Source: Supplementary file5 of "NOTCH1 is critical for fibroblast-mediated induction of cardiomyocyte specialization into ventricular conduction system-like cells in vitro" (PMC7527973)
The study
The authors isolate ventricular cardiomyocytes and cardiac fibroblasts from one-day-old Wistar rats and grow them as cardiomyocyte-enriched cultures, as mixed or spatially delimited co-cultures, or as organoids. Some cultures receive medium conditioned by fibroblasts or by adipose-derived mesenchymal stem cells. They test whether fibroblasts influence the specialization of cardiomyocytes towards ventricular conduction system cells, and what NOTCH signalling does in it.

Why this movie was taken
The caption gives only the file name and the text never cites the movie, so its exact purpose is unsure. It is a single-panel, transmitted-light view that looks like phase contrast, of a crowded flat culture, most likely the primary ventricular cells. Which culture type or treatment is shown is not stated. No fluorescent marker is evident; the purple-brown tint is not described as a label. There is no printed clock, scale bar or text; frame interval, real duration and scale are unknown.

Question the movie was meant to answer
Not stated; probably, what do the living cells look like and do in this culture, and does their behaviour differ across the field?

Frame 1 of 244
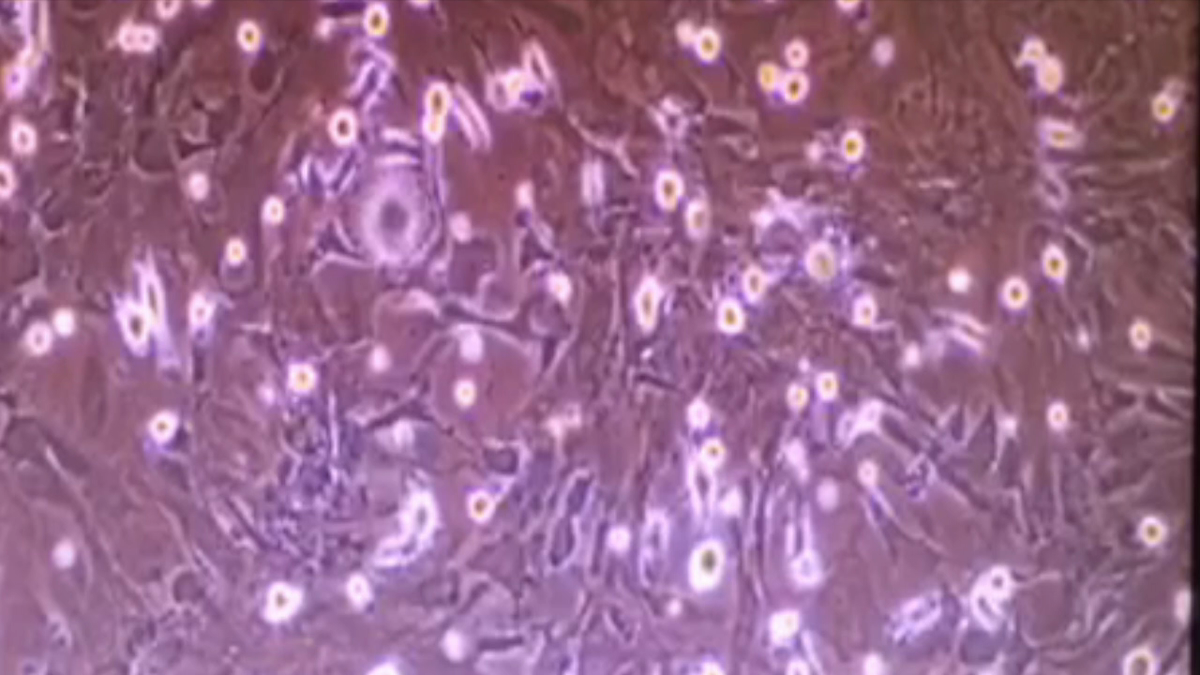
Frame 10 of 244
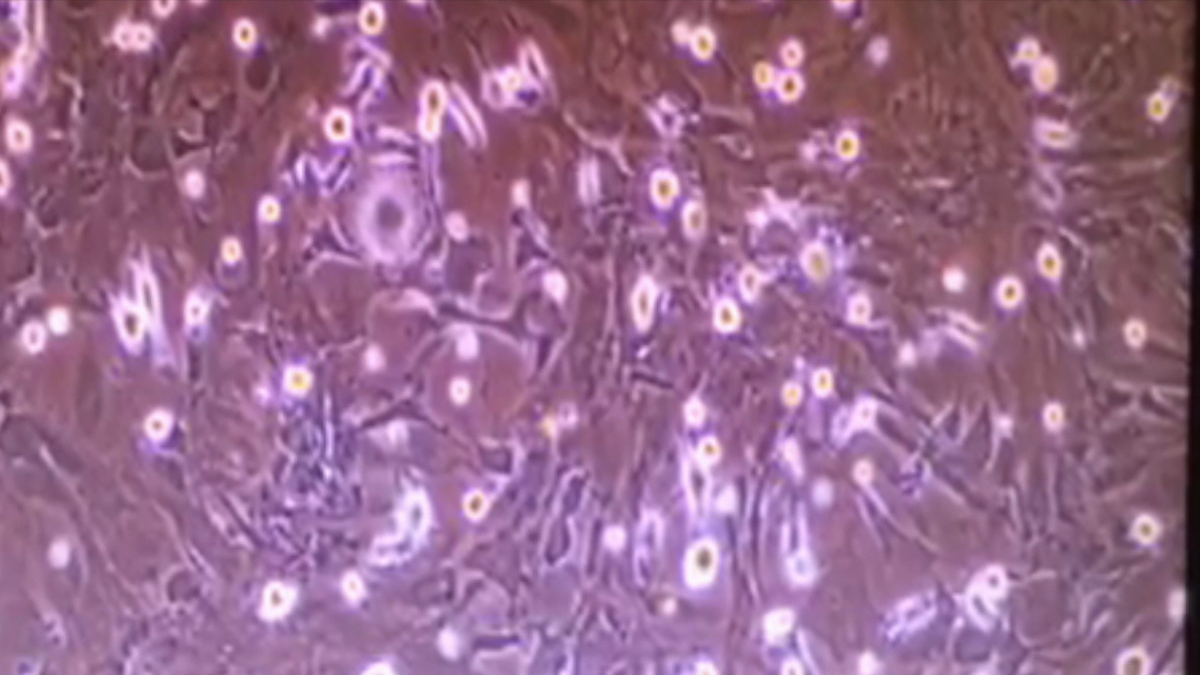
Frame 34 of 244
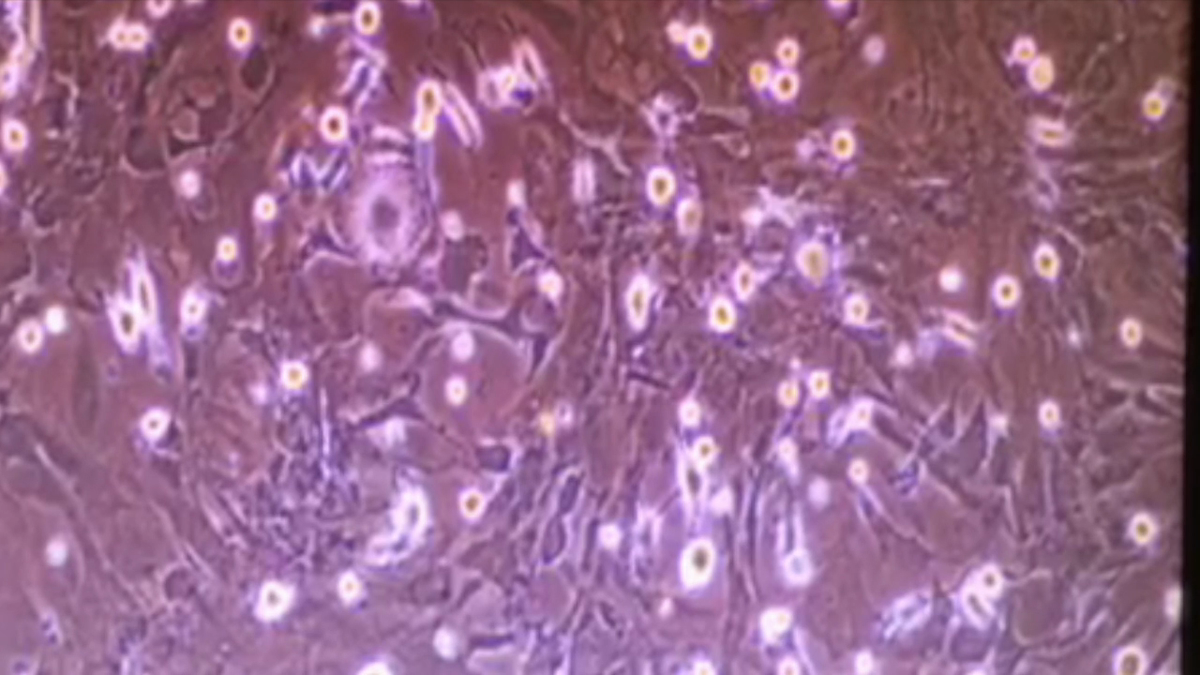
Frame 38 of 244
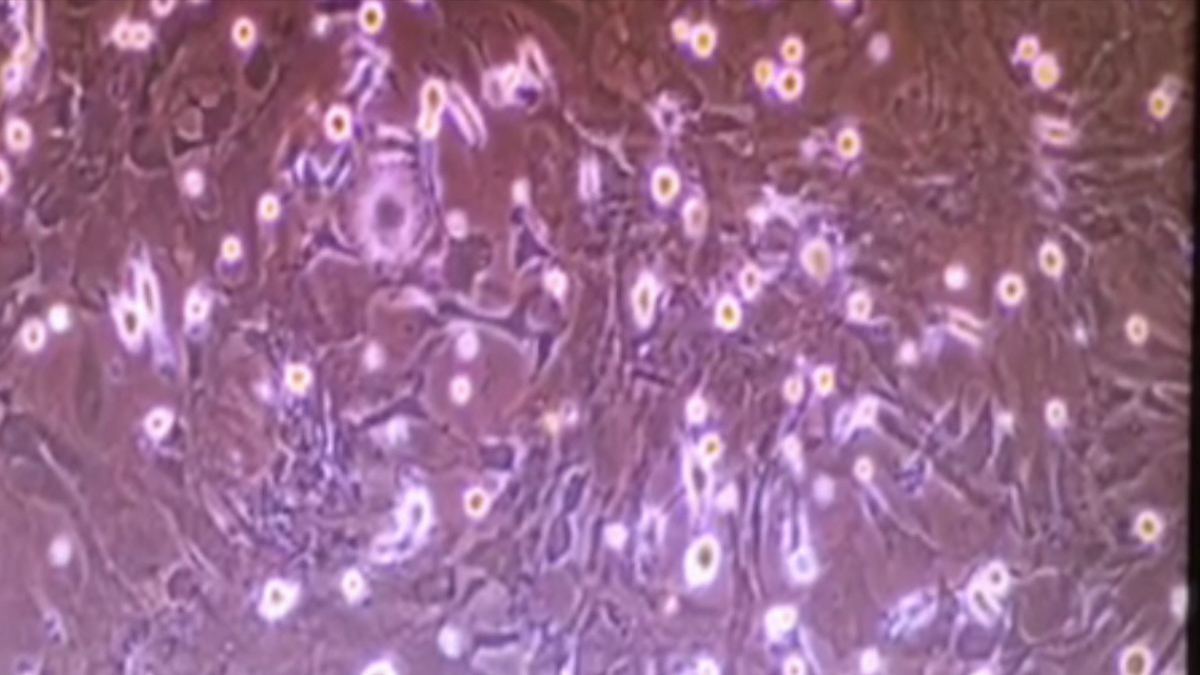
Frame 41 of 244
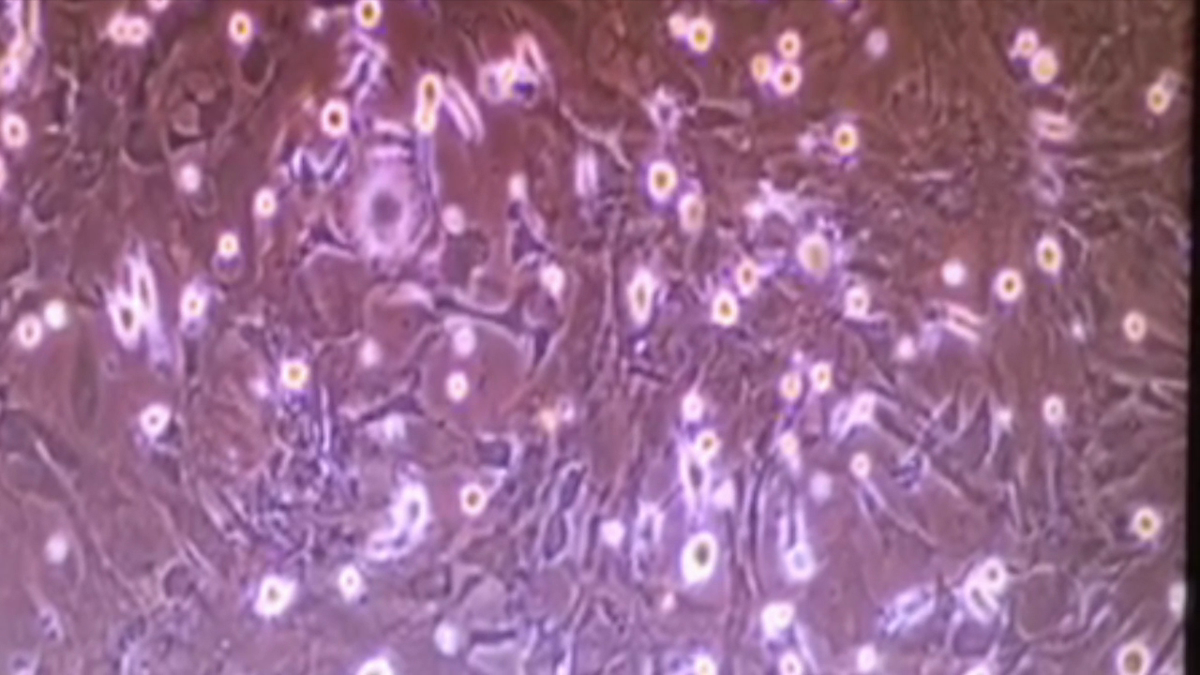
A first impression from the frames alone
Two separated patches stay in step for all 16 beats across a layer that hardly shortens. The frames show both patches pulling and releasing within about one frame of each other at every beat, with no drift in relative timing. The patches lie roughly twenty round-cell diameters apart, and most of the layer between them barely moves. Independent pacemakers would be expected to drift apart, so the patches probably share excitation. The link is inferred: thin or weak myocytes hidden in the layer, fibroblasts passing current through gap junctions, mechanical entrainment through the sheet, or a common pacemaker outside the view. A lag below one frame cannot separate these, because cardiac conduction can cross such a distance in much less than one video frame.

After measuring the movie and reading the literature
Heart-cell patches beat together across a sheet
Two strongly beating patches in a rat heart-cell culture stay in step for 16 of 16 beats while the straight strip between them is mostly stretched, most likely because they belong to one connected sheet of heart muscle cells, although the movie cannot show what links them.

No test of cause is possible in this movie: there is no label for muscle, no voltage or calcium signal, no cut, no clock. What follows separates what is seen from what is inferred.

The reader saw two distant patches of a ventricular culture pulling in step across a layer that hardly shortens. I stabilised the shaking camera and tracked small blocks. The left and right patches, tracked separately, beat together in 16 of 16 beats: the right follows by 0.06 frame on average, with scatter 0.15. A synthetic movie with a deliberate one-frame delay returned 1.00 frame in 8 of 8 beats, so the near-zero lag is measured. Relative timing shifts by about 0.3 frame in total; independent pacemakers are very unlikely. The patches are about 22 round-cell diameters apart.

The reader is also right about the straight corridor: 74-85% of its blocks lengthen at each beat and only 3-5% shorten. My first version said that weak shortening lies within it; most of that was spill-over from neighbouring sites. Lengthening does not prove that muscle is absent, since weak cells can be stretched by strong neighbours, but it does not show a muscle bridge either.

The two patches are not the only contracting places. Tissue draws together at seven others, in 15 or 16 of 16 beats, and none is produced by tracking when only the two patches move. However, only 3 of 7 pull tissue away from the nearest patch, and two of those are at the edge. One interior site, right of the right patch, is clear additional contraction; the others may be passive.

Several regions are also locked to one beat in 2 of 2 other movies: within about half a frame in Supplementary file 4, more loosely in file 3, where one region lags by about a frame. None shows uncoupled patches as a control.

One connected muscle network, possibly running around the corridor, is the simplest explanation, about 75%: the authors' cultures are about 50% or 80% cardiomyocytes. Fibroblasts bridging a real gap get 15%. They do this in culture over up to 300 micrometres, but delays rise to 11 ms with only two in series, hard to fit with the lag unless the frame rate is unusual. Mechanical pull gets 7%.

The paper never analyses the movie or spontaneous synchrony (figures 1, 2, 4, 5, 8). Synchronous beating, including through non-muscle cells, is long known. The observation holds; it is ordinary unless staining and fast calcium imaging of this field show a corridor without muscle.

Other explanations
1. Fibroblasts, with or without scattered myocyte 'repeaters', carry current across a real myocyte gap: about 15%. For: the corridor lengthens; fibroblast conduction up to 300 um and synchrony over at least 150 um are published (review). Against: delays rise from 0.7-2.2 ms with one fibroblast to 11 ms with two, so a long pure fibroblast chain should cost a frame or more at ordinary video rates, against 0.06 frame here; not decisive because the frame rate is unknown.
2. Mechanical entrainment through the sheet: about 7%. For: the layer is strained on each beat. Against: no specific evidence; not separable here.
3. Common pacemaker out of view feeding both by separate paths: included in the best explanation; not distinguishable.
4. Independent pacemakers that happen to match: about 1%; 16 of 16 beats matched, total shift about 0.3 frame. A tiny period difference of 0.12% is not formally excluded (p = 0.02).
5. Shake, alignment or compression artefact: about 2%. Two affine terms correlate with the beat (r 0.33 and -0.37), but by their size contribute about 0.0003 to divergence against 0.006-0.02 measured; lag and two-patch controls behave as expected. The synthetic movies use JPEG rather than video compression.

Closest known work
Nearest opened: PMC3123623 (passages). Cardiomyocyte networks joined by fibroblasts beat in synchrony, with delays 0.7-2.2 ms for one fibroblast and 11 ms for two, and occasional loss of synchrony. Same: separated groups beating together. Differs: known cells on a chip, with electrodes.
PMC10538996 (opened, passages): review of synchrony of distant cardiomyocytes (at least 150 um) through non-myocytes and of conduction over up to 300 um of fibroblasts between neonatal rat strands; primary papers not opened. Same phenomenon, better controlled.
PMC4632504 (opened, passages): neonatal Wistar rat fibroblast-cardiomyocyte co-cultures, beating measured by impedance and phase contrast; passages read do not describe a patch pair.
PMC8178324 (abstract only): synchronised beating of cardiomyocyte clusters.
Left as new: only an unlabelled further example, with corridor strain measured.

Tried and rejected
Rejected from my own first version: (a) that weak shortening lies inside the corridor, because it is mostly spill-over from neighbouring sites; (b) that seven extra sites are all active contraction, because 4 of 7 fail the drag test and 3 of 7 are at the edge; (c) that one region of Supplementary file 3 has no common period, because 5 of 5 share it. Full-resolution tracking gave no result. Raw frame differences are dominated by shake. The synthetic A+B movie tests tracking leakage, not passive mechanics in an uneven sheet. Small slope (p = 0.02) not treated as established drift. Later relaxation away from A not pursued.

